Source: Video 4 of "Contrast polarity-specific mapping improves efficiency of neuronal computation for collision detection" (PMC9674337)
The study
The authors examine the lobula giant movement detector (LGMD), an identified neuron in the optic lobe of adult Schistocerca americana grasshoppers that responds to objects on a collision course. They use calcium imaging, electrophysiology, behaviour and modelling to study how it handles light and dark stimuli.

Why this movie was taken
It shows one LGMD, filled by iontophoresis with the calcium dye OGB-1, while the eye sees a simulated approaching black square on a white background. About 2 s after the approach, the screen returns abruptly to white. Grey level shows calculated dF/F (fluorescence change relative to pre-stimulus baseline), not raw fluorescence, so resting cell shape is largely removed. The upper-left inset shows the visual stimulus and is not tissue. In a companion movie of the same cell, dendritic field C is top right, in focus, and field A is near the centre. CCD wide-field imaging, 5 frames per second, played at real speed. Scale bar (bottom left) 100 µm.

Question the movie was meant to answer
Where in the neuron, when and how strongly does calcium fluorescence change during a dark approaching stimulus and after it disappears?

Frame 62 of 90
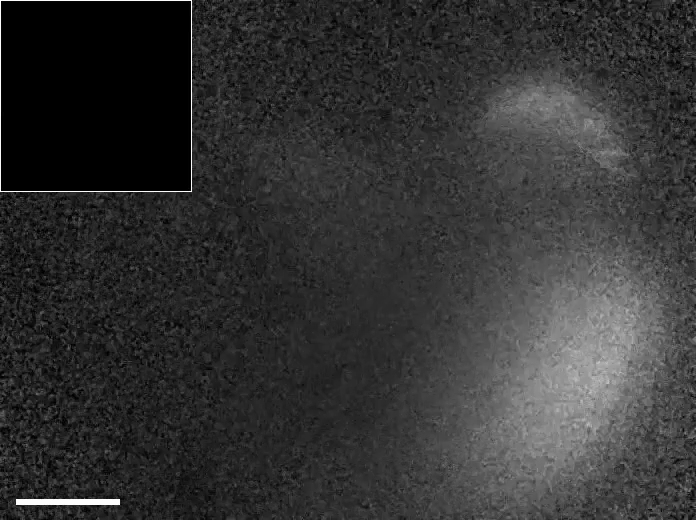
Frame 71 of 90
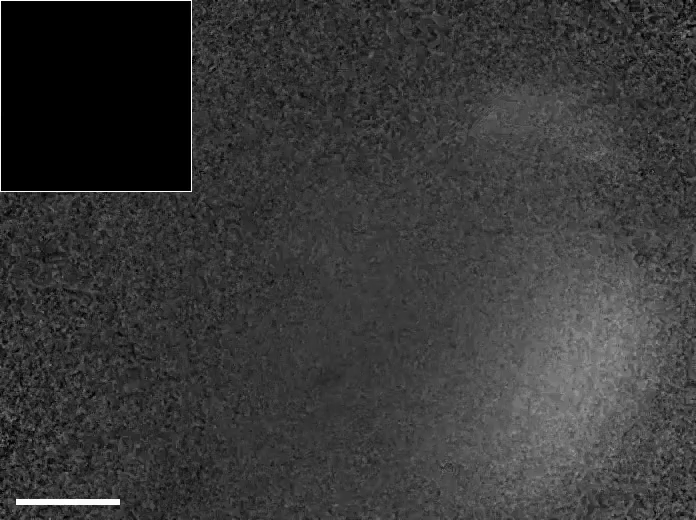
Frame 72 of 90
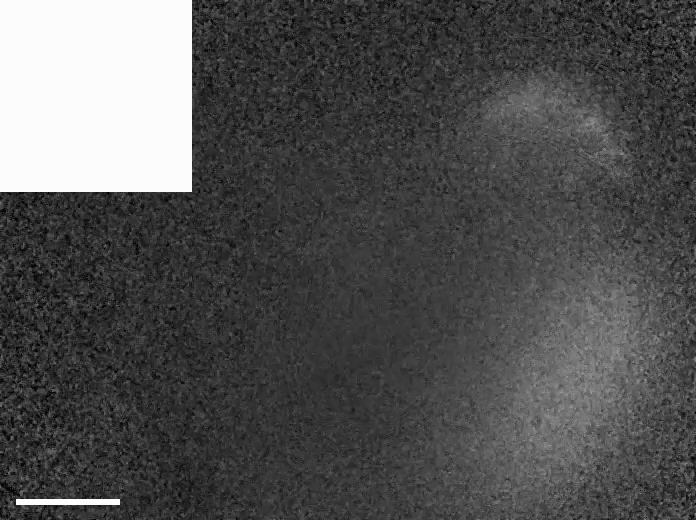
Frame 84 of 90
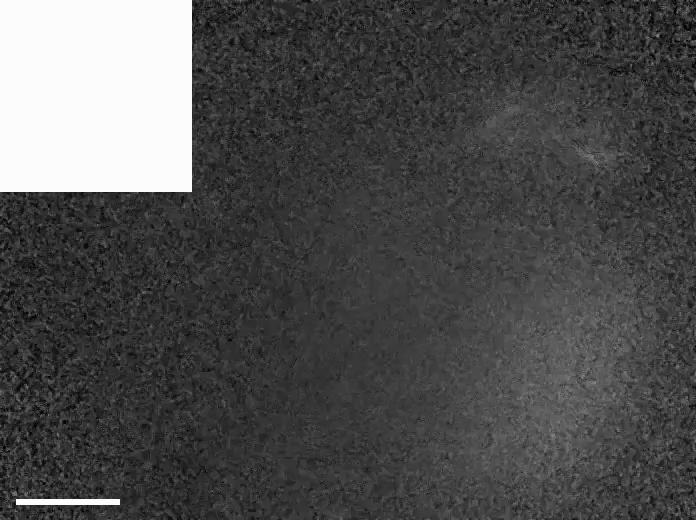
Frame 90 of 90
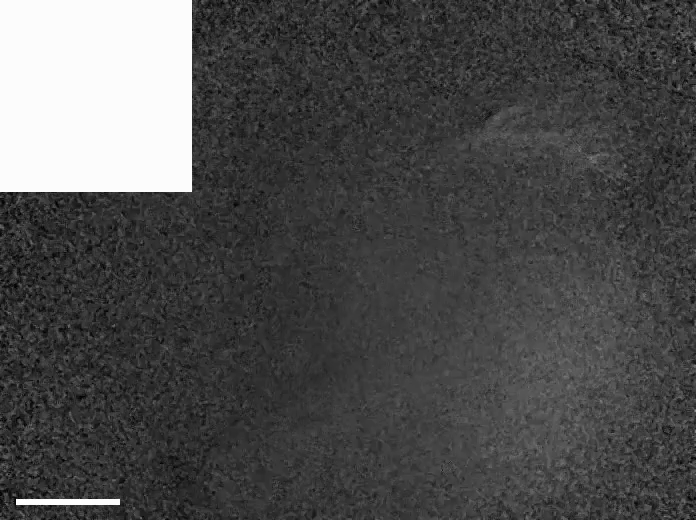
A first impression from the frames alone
Return of light raises calcium again in field C alone. Seen: within one 0.2 s frame of the screen turning white, OGB-1 dF/F rises along C's arc with branch detail. Field A's patch only keeps fading, and the probable trunk shows no clear rise. Known: C was classically described as receiving inhibition, and chloride channels do not carry calcium. Inference: ON inputs probably excite C directly, through calcium-permeable receptors or local calcium channels, so light and dark signals enter the cell on partly different dendrites. The missing trunk signal makes spike-driven entry less likely but does not exclude it.

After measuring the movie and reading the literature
Returning light re-excites one dendrite branch field
When the screen turns white again, calcium rises sharply in one branch system (field C) of a grasshopper's collision-detecting neuron while the main branch system (field A) mostly keeps fading; the paper's authors already plotted this recording and reported the same preference across animals.

What was not tested comes first: one ON flash in one cell is available, and neither the movies nor the paper passages I read include receptor block, spike suppression or block of inhibition during that flash. Cause is therefore inferred.

The lobula giant movement detector collects visual signals on separate dendritic fields. Here a black square looms, fills the screen and is abruptly replaced by white, a luminance increase. In the first white frame field C jumps from 19.5 to 33.5 and then to 45.3, a first step about eight times the preceding frame-to-frame SD. Background does not brighten, the difference image outlines C without movement pairs, and C shifts at most 0.2 pixels to frame 76. Every one of 15 decay fits leaves a large C excess (16.7-31.3). Fine lines after frame 77 are partly movement.

'C alone' must be narrowed to 'mainly C'. Field A's decline pauses, with an excess of 4.7-13.3 depending on the fit; against fake steps the margin is moderate for A and weak for its bright core. Scattered light, fit error and weak ON input are not separated. The trunk is unresolved: its value falls within the fake-step range.

The same cell offers one reverse trial. When a white loom ends in darkness, raw fluorescence rises in A and at the spike zone while C goes on falling. This argues that C's calcium does not merely follow spiking, although background-subtracted spike-zone signal in the dF/F version was nearly flat.

Direct ON excitation of C is the best explanation, about 88%. The authors supply the support: acetylcholine raises calcium only in exposed C branches, mecamylamine near C reduces loom responses there, and the dendrites are stated to lack voltage-gated calcium channels. Counts against a strict rule exist: about two animals in Fig. 2L have larger OFF than ON flash responses in C and one has larger ON in A; after checkered looms the C-over-A flash difference is not significant; and on average the spike zone rises more than C, so this trial's quiet trunk is not general evidence. Release from inhibition may contribute.

None of this is new. Figure 2D plots this recording and stars C's rebound; Figures 2F, J, L and 6C, D give flash data across animals, and the text states the C/A preference. The Discussion calls it the first report of ON excitation to C while stressing incomplete selectivity. A 2024 model cites it; earlier papers treated C as inhibited in passages read.

Verdict: real, correctly interpreted, slightly overstated, and a main finding of the source paper.

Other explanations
1. Spike-driven entry through voltage-gated calcium channels in C: about 5%. For: on average SIZ rises more than C at ON flashes. Against: at the same cell's OFF flash raw SIZ rises while C falls; channels stated absent in dendrites. Missing test: spike suppression.
2. Release from OFF inhibition as main cause: about 6%; as a contributor, open. For: C receives OFF inhibition. Against: white looms drive C strongly from a dark background, so ON excitation exists. Missing test: blocking inhibition during the flash.
3. Artefact for frames 72-76: about 1%. Movement does affect later frames.
4. A's pause: scattered light, decay-fit error, or weak ON input to A. Not separated here; the paper's average shows a small A rise at ON flashes.

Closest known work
PMC9674337 (source; large parts of text and the imaging figures opened): same event, same recording plotted, same interpretation, plus population data and pharmacology. It says C-preferring, not C-only. Left as new: nothing of substance.
PMC5997271 (passages opened): same neuron, dye and camera; field A excitation, C treated as inhibited; no C excitation in passages read.
PMC5947989 (passages opened): C described as receiving inhibition and lacking the HCN sag.
PMC11592146 (passages opened): model citing ON excitation of C as background.
PMC13267243 (passages opened): spike responses to white and black looms; no dendritic imaging in passages read.
PMC5075876: search abstract only, not opened.

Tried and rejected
Screen-light leak, early movement and spliced/duplicate frames. Decay-tail illusion: five start frames, three models and fake steps. Separate ON and OFF branches within C: pattern correlation 0.86 against ON split-half 0.75 and OFF split-half 0.96, so no evidence. Video 3 C residual at the OFF flash is model-dependent (-6.2 to +14.1), but the raw C trace falls and its local-test value (3.6) lies within fake steps (3.4-11.3). Background-subtracted SIZ in Video 3 is nearly flat at the OFF flash (4.90, 4.78, 4.93), unlike the raw SIZ rise; the raw trace is preferred, being free of dF/F processing and background subtraction, and Fig. 2E also shows a SIZ bump. Video 5 is a moving black dot and most frames are duplicates, so it gives no ON step. Video 7 (white dot, another cell) brightens field C in focus, but also SIZ and slightly A. Video 6 not opened.

